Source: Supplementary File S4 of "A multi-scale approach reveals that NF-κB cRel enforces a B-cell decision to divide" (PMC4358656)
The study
The authors purify naïve B cells from mouse spleen, stimulate them in culture with CpG (a TLR9 agonist), and follow single cells and their descendants by time-lapse microscopy to ask how each cell's fate, division or death, is determined. They compare wild-type cells at high and low CpG, cells lacking the NF-κB protein cRel, and cells treated with rapamycin.

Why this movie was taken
It is the tracked video of the cRel-deficient condition, stimulated with 250 nM CpG. Cells are in a microwell, imaged in phase contrast with a 10× objective; there is no fluorescent reporter. Coloured marks are presumably overlays from the semi-automated tracking software; the paper does not explain the colours. Single field of view. Images were acquired every minute for 6 days; the movie's frame interval and exact time span are not stated, and no clock or scale bar is visible in the frames supplied.

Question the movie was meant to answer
How do B cells lacking cRel behave after stimulation, in growth, division, death and total number?

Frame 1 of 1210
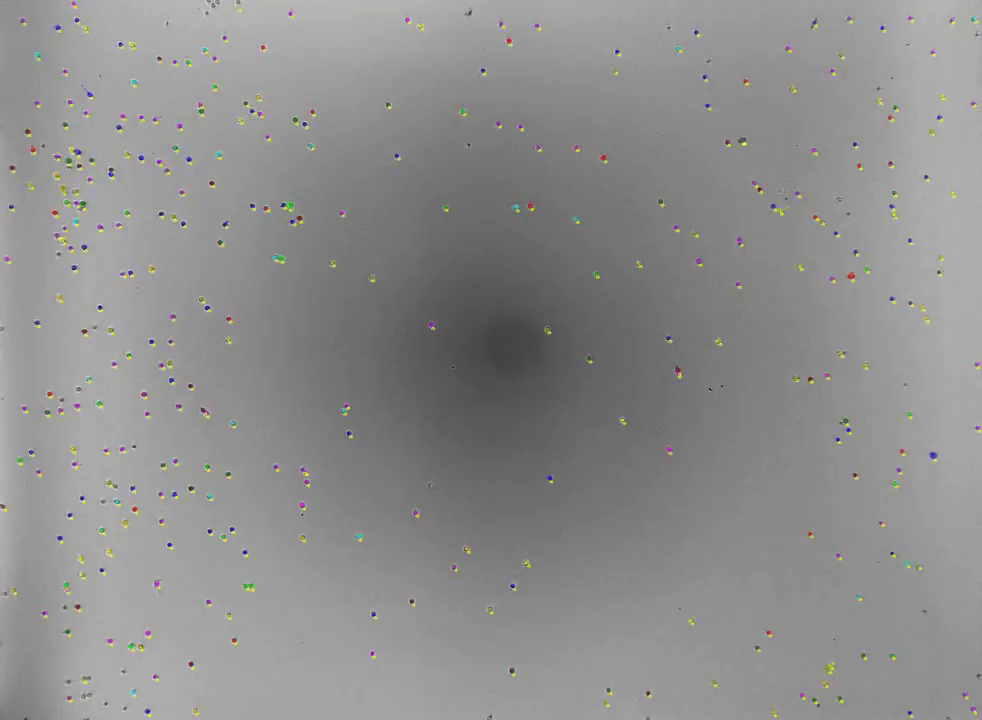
These are naïve mouse splenic B cells, which normally rest outside the cell cycle as small cells with little cytoplasm and die within days in culture unless they receive a signal. CpG DNA supplies one: it binds TLR9 in endosomes and, through MyD88 and the IKK kinases, frees NF-κB dimers to enter the nucleus. In wild-type B cells, cRel-containing dimers are known to support survival genes such as Bcl-xL and the Myc and cyclin programme that drives growth and cell-cycle entry. A responding cell typically enlarges for about a day or more before its first division, then its progeny divide faster. These cells lack cRel but keep RelA, so the experiment asks which of these steps fails: protection from death, the commitment to grow, or later divisions.

At the start the population looks quiescent. A few hundred cells lie scattered, mostly singly, and are small, round and fairly uniform, with no obvious enlarged blasts or large clusters of progeny. Close pairs probably settled together, since one frame cannot show division. Cells are denser along one side of the well, probably from uneven seeding. A few small, dark, untracked bodies may be cells that died during purification, or debris. The tracking marks hide much of each cell's texture, so viability cannot be judged cell by cell.

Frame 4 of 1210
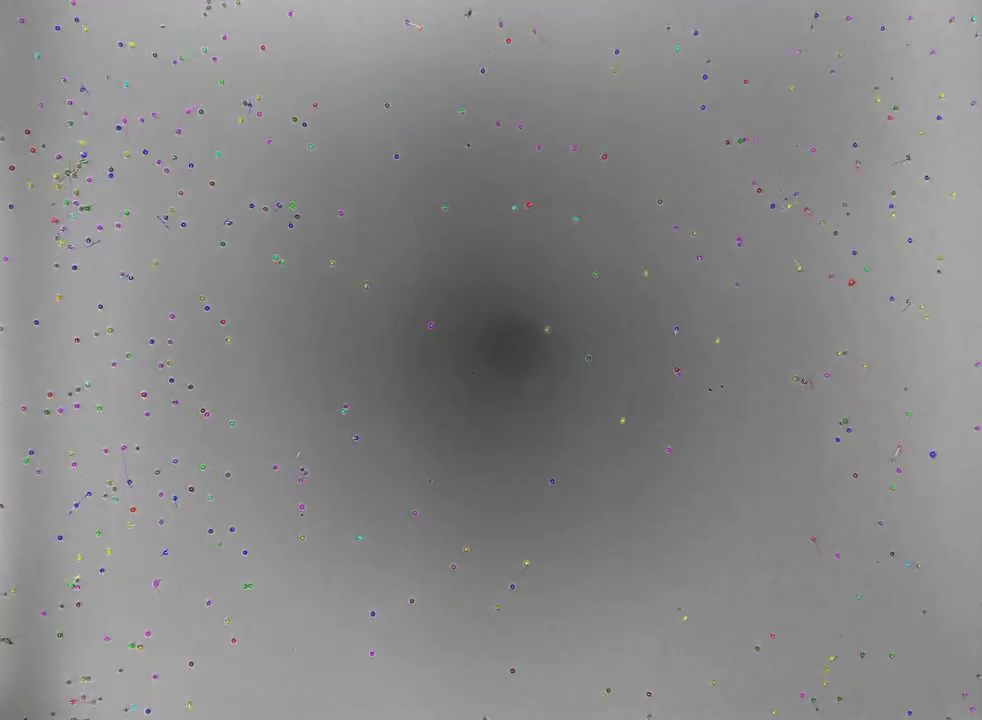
The B cells are still in the lag before any fate decision shows. They remain small, round and single, with no clear enlargement, division or death. That is expected: if the movie spans the full six days, this interval is only about 20 minutes, too short for a resting lymphocyte to build much mass even if TLR9 has already activated RelA. It therefore says nothing yet about the loss of cRel.

What does differ between cells is movement. Most hold their positions, while a minority shift by about a cell diameter or more, in different directions. Stage drift or bulk flow would carry neighbours together, so these cells are probably crawling or are loosely attached and being jostled; without visible protrusions I cannot separate the two. Naïve B cells are known to be motile. Some long track lines in crowded areas may be linking errors rather than real paths, so they should not be read as speed.

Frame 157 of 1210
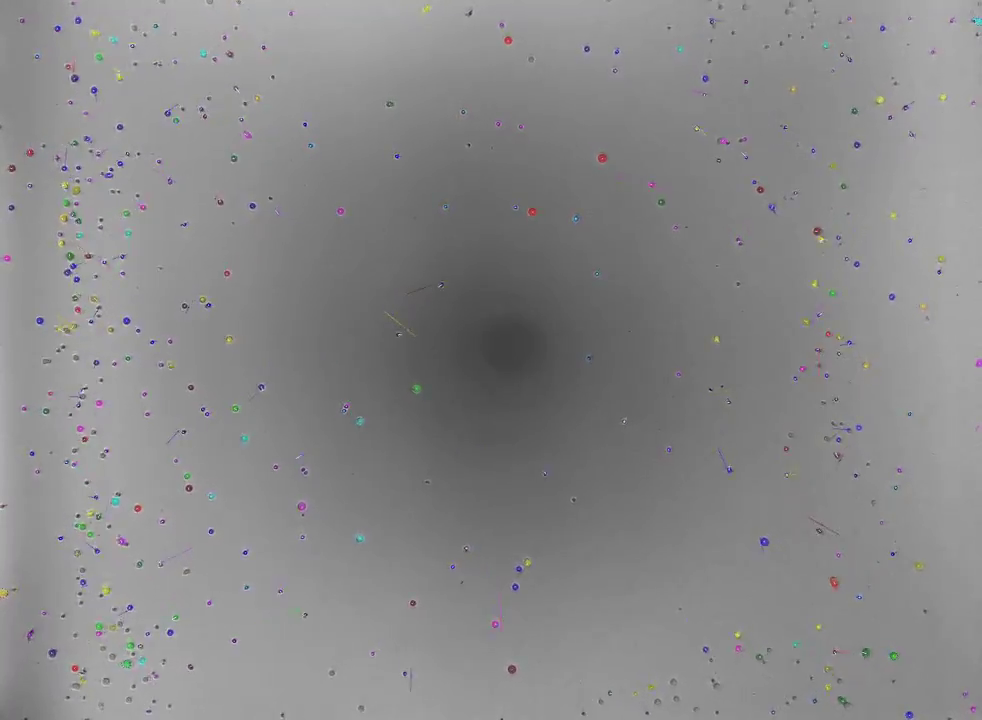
A minority of the cRel-deficient B cells have begun to grow, while many neighbours remain the size of resting cells. Several isolated cells that barely moved have become clearly larger and stayed round. The increase is gradual, most obvious in the second half of the interval, and sustained, which fits blast formation better than the swelling of a dying cell. If the movie spans six days, about 18 hours have passed, a plausible time for growth before a first division. So loss of cRel does not block growth in every cell; RelA and other TLR9-driven signals, probably including mTOR-dependent protein synthesis, may suffice in some. Whether fewer cells grow than in wild type cannot be judged here.

I see no convincing division. Some small, dark bodies may be dying cells, but broken tracks prevent a death count. Cells have also gathered into bands near both sides of the well, by crawling or passive drift, so local crowding is not proliferation.

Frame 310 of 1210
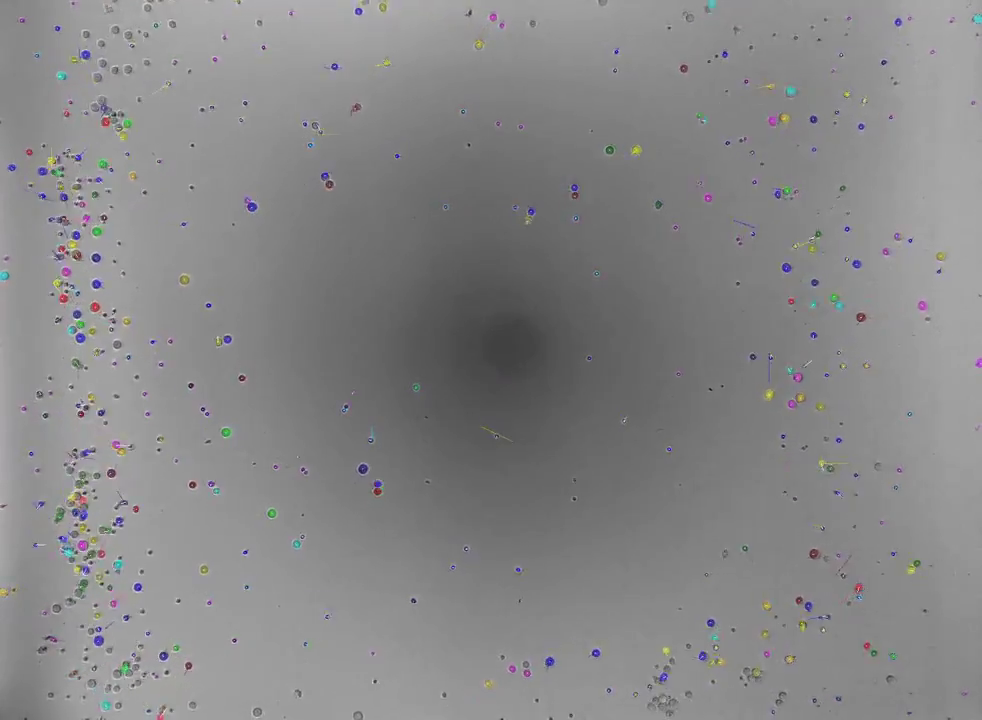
Some cRel-deficient B cells now complete division, so cRel is not strictly required for cell-cycle entry or cytokinesis. Isolated blasts are replaced by close pairs of smaller cells, the first near 24 hours if the movie spans six days, and others at about 26, 27 and 36 hours. In one lineage, between the crowded band and the well's centre, a blast divides near 29 hours, its daughters separate and regrow, and one divides again near 37 hours while its sister remains large. A second cycle of about 8 hours after a day-long first matches the slow-first, fast-later schedule of B cells. Cells lacking cRel are reported not to enter division when stimulated through the antigen receptor [PMC3694893], so TLR9 probably supplies a bypass, perhaps RelA or Myc induced by other routes.

Growth has also spread to more cells in both bands and along the lower edge. Yet many small cells sit unchanged, either quiescent or already dead. One isolated blast nearer the centre shrinks close to resting size between about 26 and 29 hours without dividing, then stays put, so growing cells probably can die first. Objects in view rise by only about a quarter, and migration adds to the crowding, so net expansion is still small.

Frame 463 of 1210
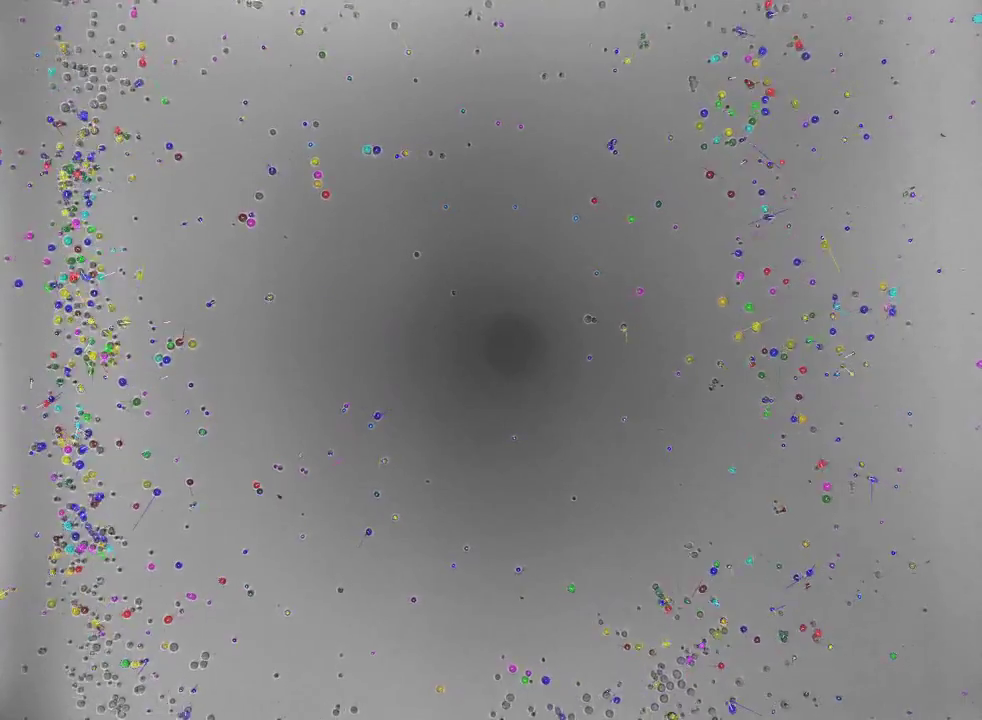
The responding cRel-deficient B cells are now well into repeated division, and the population is expanding: on the assumed six-day scale, objects in view rise from about 500 to 750 between 37 and 55 hours, and the area they cover grows by about half. One isolated blast beside the denser band was itself born near 36 hours, when a larger blast divided and the other daughter crawled away. It regrows, divides near 43–44 hours, and both daughters divide within about an hour and a half of each other near 52–53 hours. Four cells result, joined by a fifth that crawls in from the band. Cycles of 7–9 hours with near-synchronous sisters would fit inheritance of similar amounts of growth and cell-cycle regulators. Elsewhere, a blast toward the centre beside a small, still neighbour divides near 51 hours, so lineages keep different timetables.

Both bands fill with many mid-sized cells, as expected when fast cycles leave little time for regrowth. Migration contributes, but the isolated lineages show that division does too.

Meanwhile, many small cells in the open centre neither grow nor move for about 18 hours; they probably died or never responded. Overlapping tracks still prevent a death count or any comparison with wild type.

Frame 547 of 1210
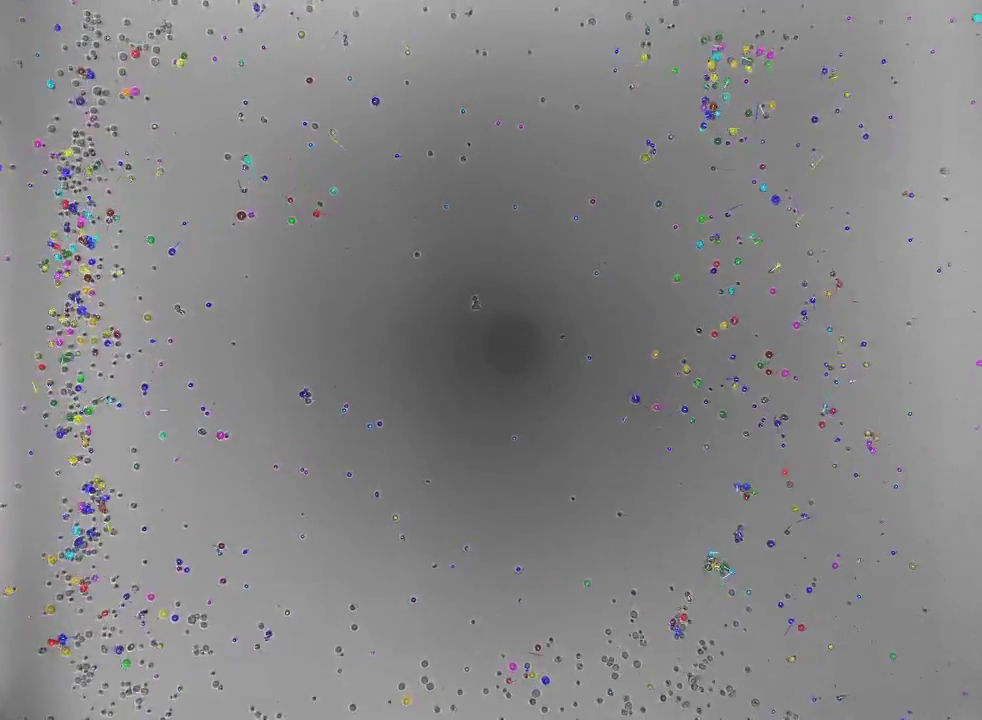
The responding cRel-deficient B cells still divide but no longer regrow fully, so expansion is slowing. On the assumed six-day scale, between 55 and 65 hours objects in view rise only slightly, enlarged ones fall by about 30% and the area covered falls by about a tenth. Shrinking progeny would follow if division outpaces growth, and dying cells that shrink would add to it. Divisions are nevertheless clear among isolated cells: two blasts in a loose column between the denser band and the centre divide within half an hour of each other near 60–61 hours.

In a neighbouring pair of sister blasts, born near 51 hours, one stays large and undivided for the whole interval. The other crawls off and divides near 63 hours, about 11 hours after birth. Even sisters can therefore keep different schedules. The four-cell family beside the denser band stays together for the first few hours, then disperses among smaller cells, and crossing paths prevent a secure count there.

In the sparser band, several compact clumps have formed. Activated B cells are known to adhere through LFA-1 and ICAM-1, but these clumps could also be progeny that have not separated. Many small central cells remain fixed, as expected of dead or unresponsive cells, while about half of the bodies in the well's central part shift position within 20 minutes.

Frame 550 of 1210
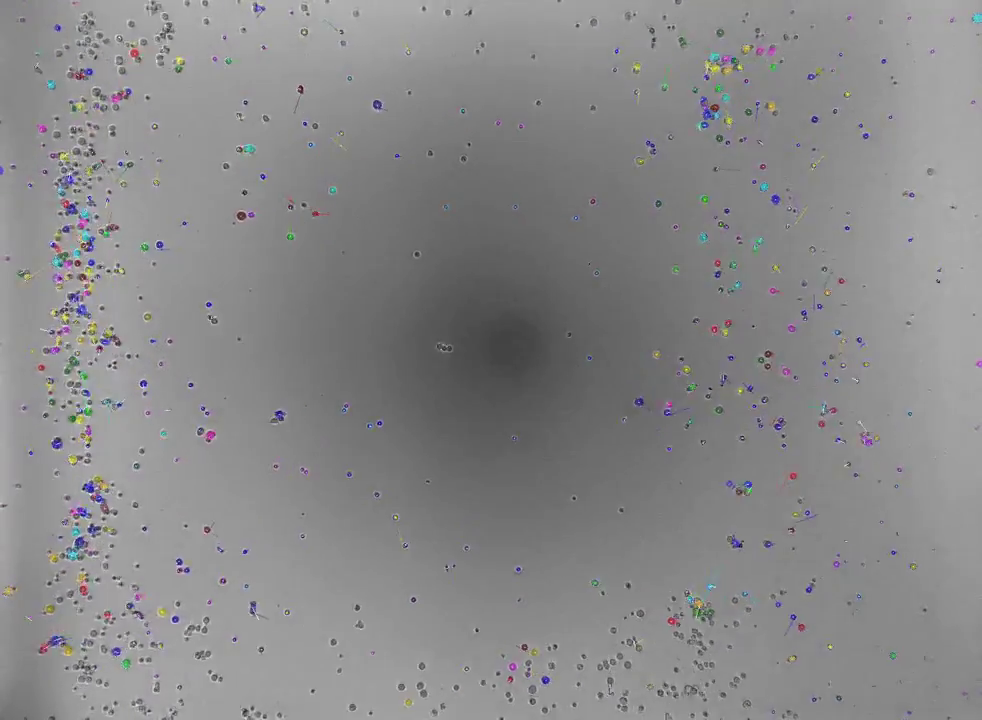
The responding cRel-deficient B cells are in a motile phase, with no convincing division, growth or death over about 20 minutes on the six-day scale. The short interval explains this: it is only a small part of even a fast B-cell cycle. Several mid-sized cells and small groups travel several cell diameters, while small cells nearby stay fixed. That contrast argues against stage drift and fits activated cells crawling by actin remodelling, though loosely attached cells could also be carried by local currents.

What is new is that some groups appear to travel as units. A trio near the well's centre shifts and turns yet stays joined, and a pair and a compact clump on the denser band's side also move without separating. Their contacts are therefore probably adhesive, perhaps through LFA-1 and ICAM-1, although they could still be sisters. A large blast beside a small neighbour barely moves, so size alone does not predict motility. This reshuffling, rather than proliferation, explains the changed pattern within the bands.

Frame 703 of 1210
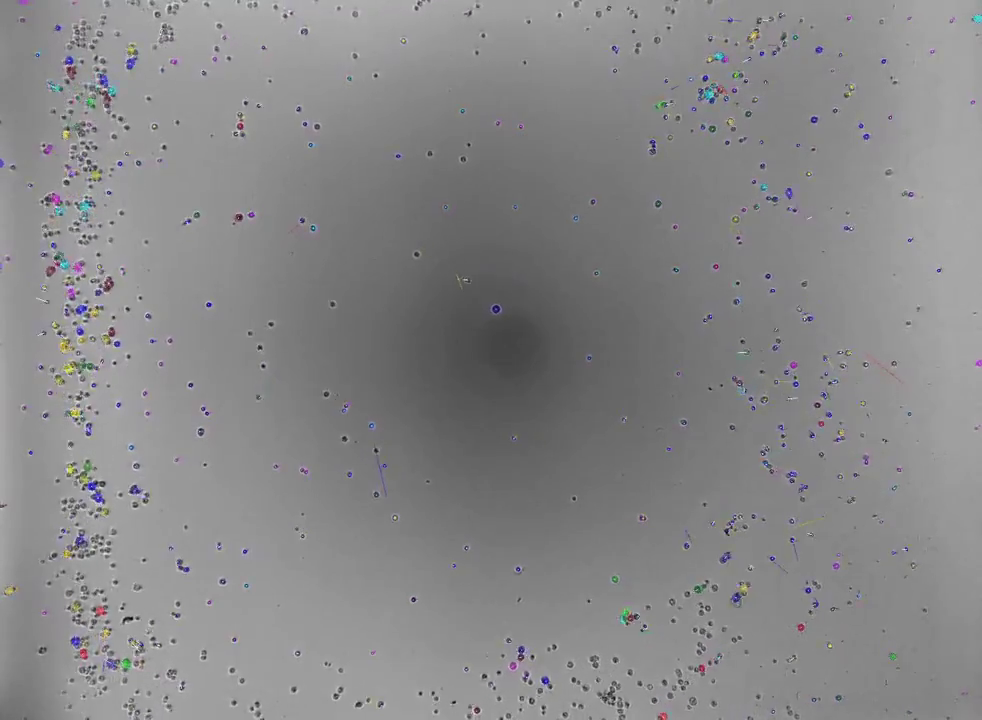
The cRel-deficient population has stopped expanding, and some large blasts now probably die instead of dividing. Over roughly 18 hours (about 65 to 84 on the assumed six-day scale), objects in view level off near 800, enlarged ones fall by nearly half, and the area covered drops by about an eighth. One large blast between the denser band and the centre, undivided for 25 hours since its birth near 51 hours, breaks into lobes within about 20 minutes near 76 hours. It shrinks within a few hours and stays put, most simply read as apoptosis; its sister had divided 13 hours earlier. A second large blast drifts toward the well's centre, becomes lobed over about the same hours, shrinks by nearly a fifth in diameter and stops near 82 hours, so it probably also died undivided, although a crawling cell can look irregular.

Weak induction of Bcl-xL without cRel could leave growing cells open to death in this way, but waning CpG could too. Division has not ceased: a cell at the edge of the sparser band divides near 70 hours. The denser band breaks into clumps separated by lasting gaps. A compact clump travels back to it without coming apart, strengthening the case for lasting adhesion. Many small central cells have still not moved, making death likelier than quiescence in a motile cell type.

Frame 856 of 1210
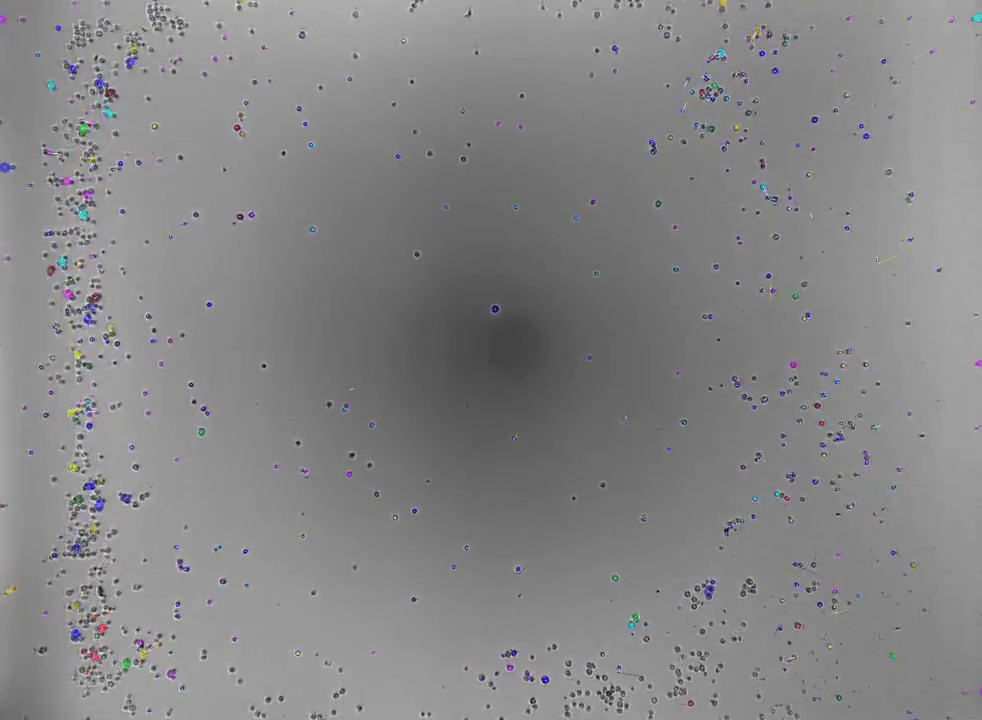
The cRel-deficient population looks largely past its proliferative burst: divisions no longer add visibly to it, and many cells have become still. Over about 84 to 102 hours on the assumed six-day scale, the number of objects stays near 800 and I see no convincing division among isolated cells. In the well's central part, only about a fifth of bodies now shift within 20 minutes, against about two fifths in the previous interval. The shrunken blast near the centre neither moves, divides nor clearly changes size for all 18 hours, as expected of a cell that died there. A compact clump beside the denser band also barely moves, unlike the travelling groups seen earlier. Falling growth signals and low Bcl-xL without cRel could explain this, as could spent CpG or medium.

Some cells still relocate. Several dark, unmarked cells in the open area shift by many diameters, by crawling or passive transport, so a missing mark does not by itself mean death. A cluster swells at the top of the denser band, but cells entering the field could account for that. A clump near the lower edge loosens, and fine specks in the lower part of the sparser band may be apoptotic remains.

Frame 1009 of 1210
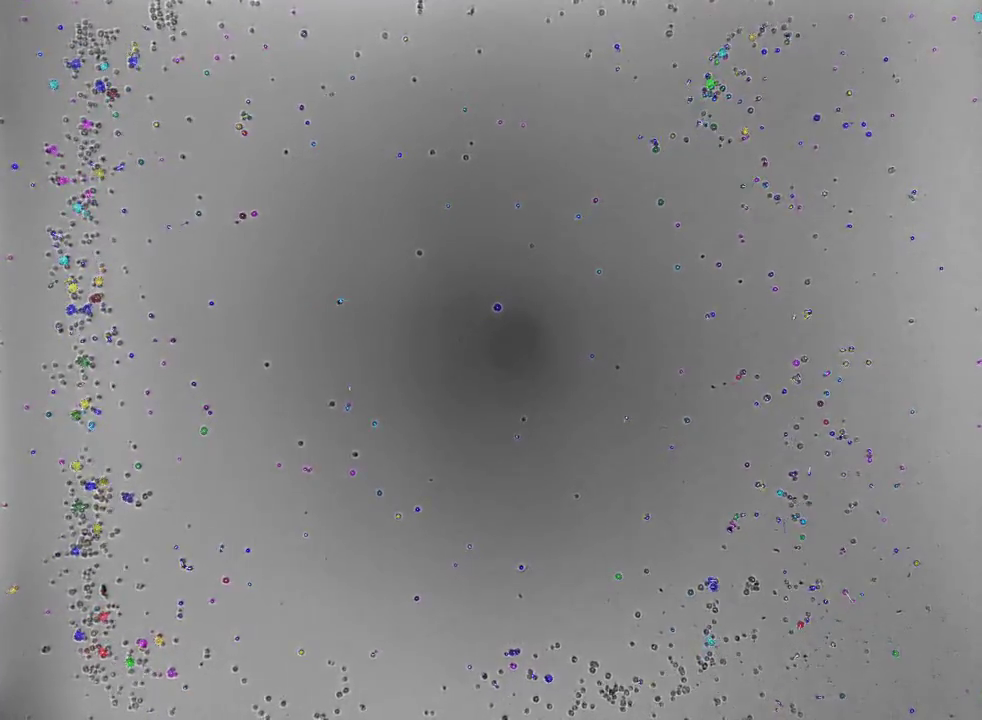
The cRel-deficient population is in a late plateau, with a few cells still active among many that no longer grow, move or visibly divide. Over about 102 to 120 hours on the assumed six-day scale, I see no convincing division. The shrunken central blast keeps its size and position, as do a pair between it and the denser band and most nearby small cells. Standing still for about 38 hours after it became lobed and shrank makes death of the central blast much likelier than arrest.

Some cells are clearly not spent. One cell between the denser band and the centre stays put for the first third, then leaves along a curved path while its neighbours remain fixed; this looks like crawling, so a stationary spell alone does not prove death. A small group also travels along the lower edge toward the sparser band, and unmarked cells cross the centre. Survivors may rely on RelA-driven Bcl-2-family expression, which this movie cannot test. The denser band remains in clumps separated by gaps, with some rearrangement but no obvious net gain; persistent corpses would hide a fall in living cells.

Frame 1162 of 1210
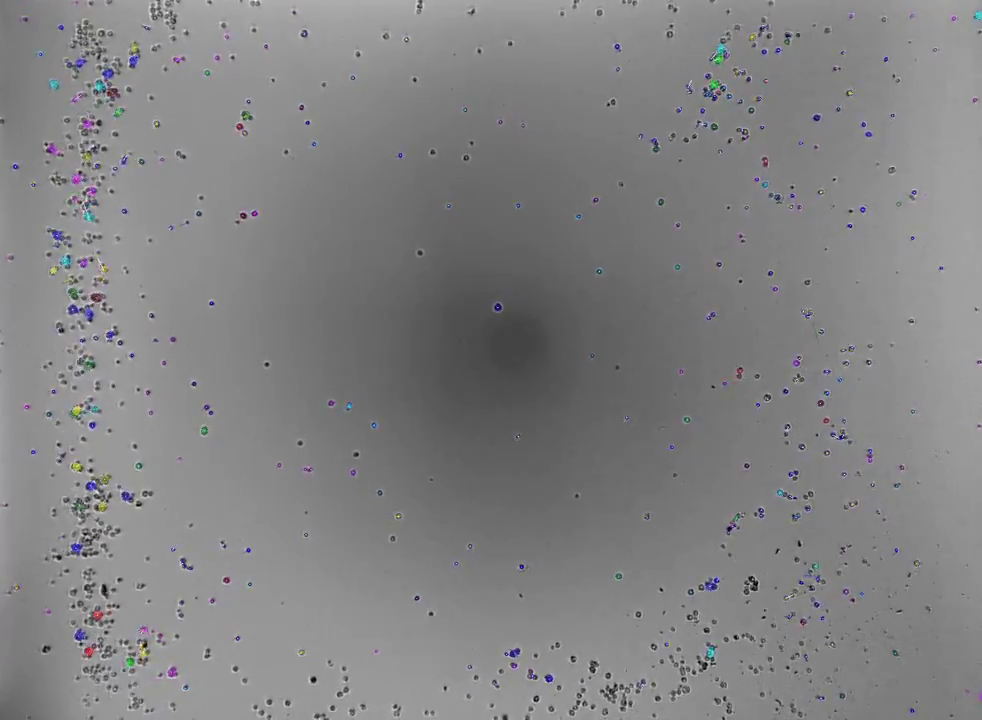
The cRel-deficient culture is still in its late plateau. Death and fragmentation now probably weigh more than division, since I see no convincing division over about 120 to 138 hours on the assumed six-day scale. The denser band keeps its clumps and gaps, with small rearrangements but no clear net gain. The shrunken central blast has now held its place and size for over 50 hours, most simply explained by its death.

Fine specks have become more numerous in the lower part of the sparser band, and some bodies there and along the lower edge look darker and more compact. This would fit apoptotic cells shedding fragments, although drifting debris or focus could contribute. With no phagocytes to clear them, such corpses would persist.

A few cells remain mobile. An isolated cell between the denser band and the centre leaves early and seems to settle beside others nearer the lower edge. Some survival without cRel therefore seems likely, though passive transport is possible.

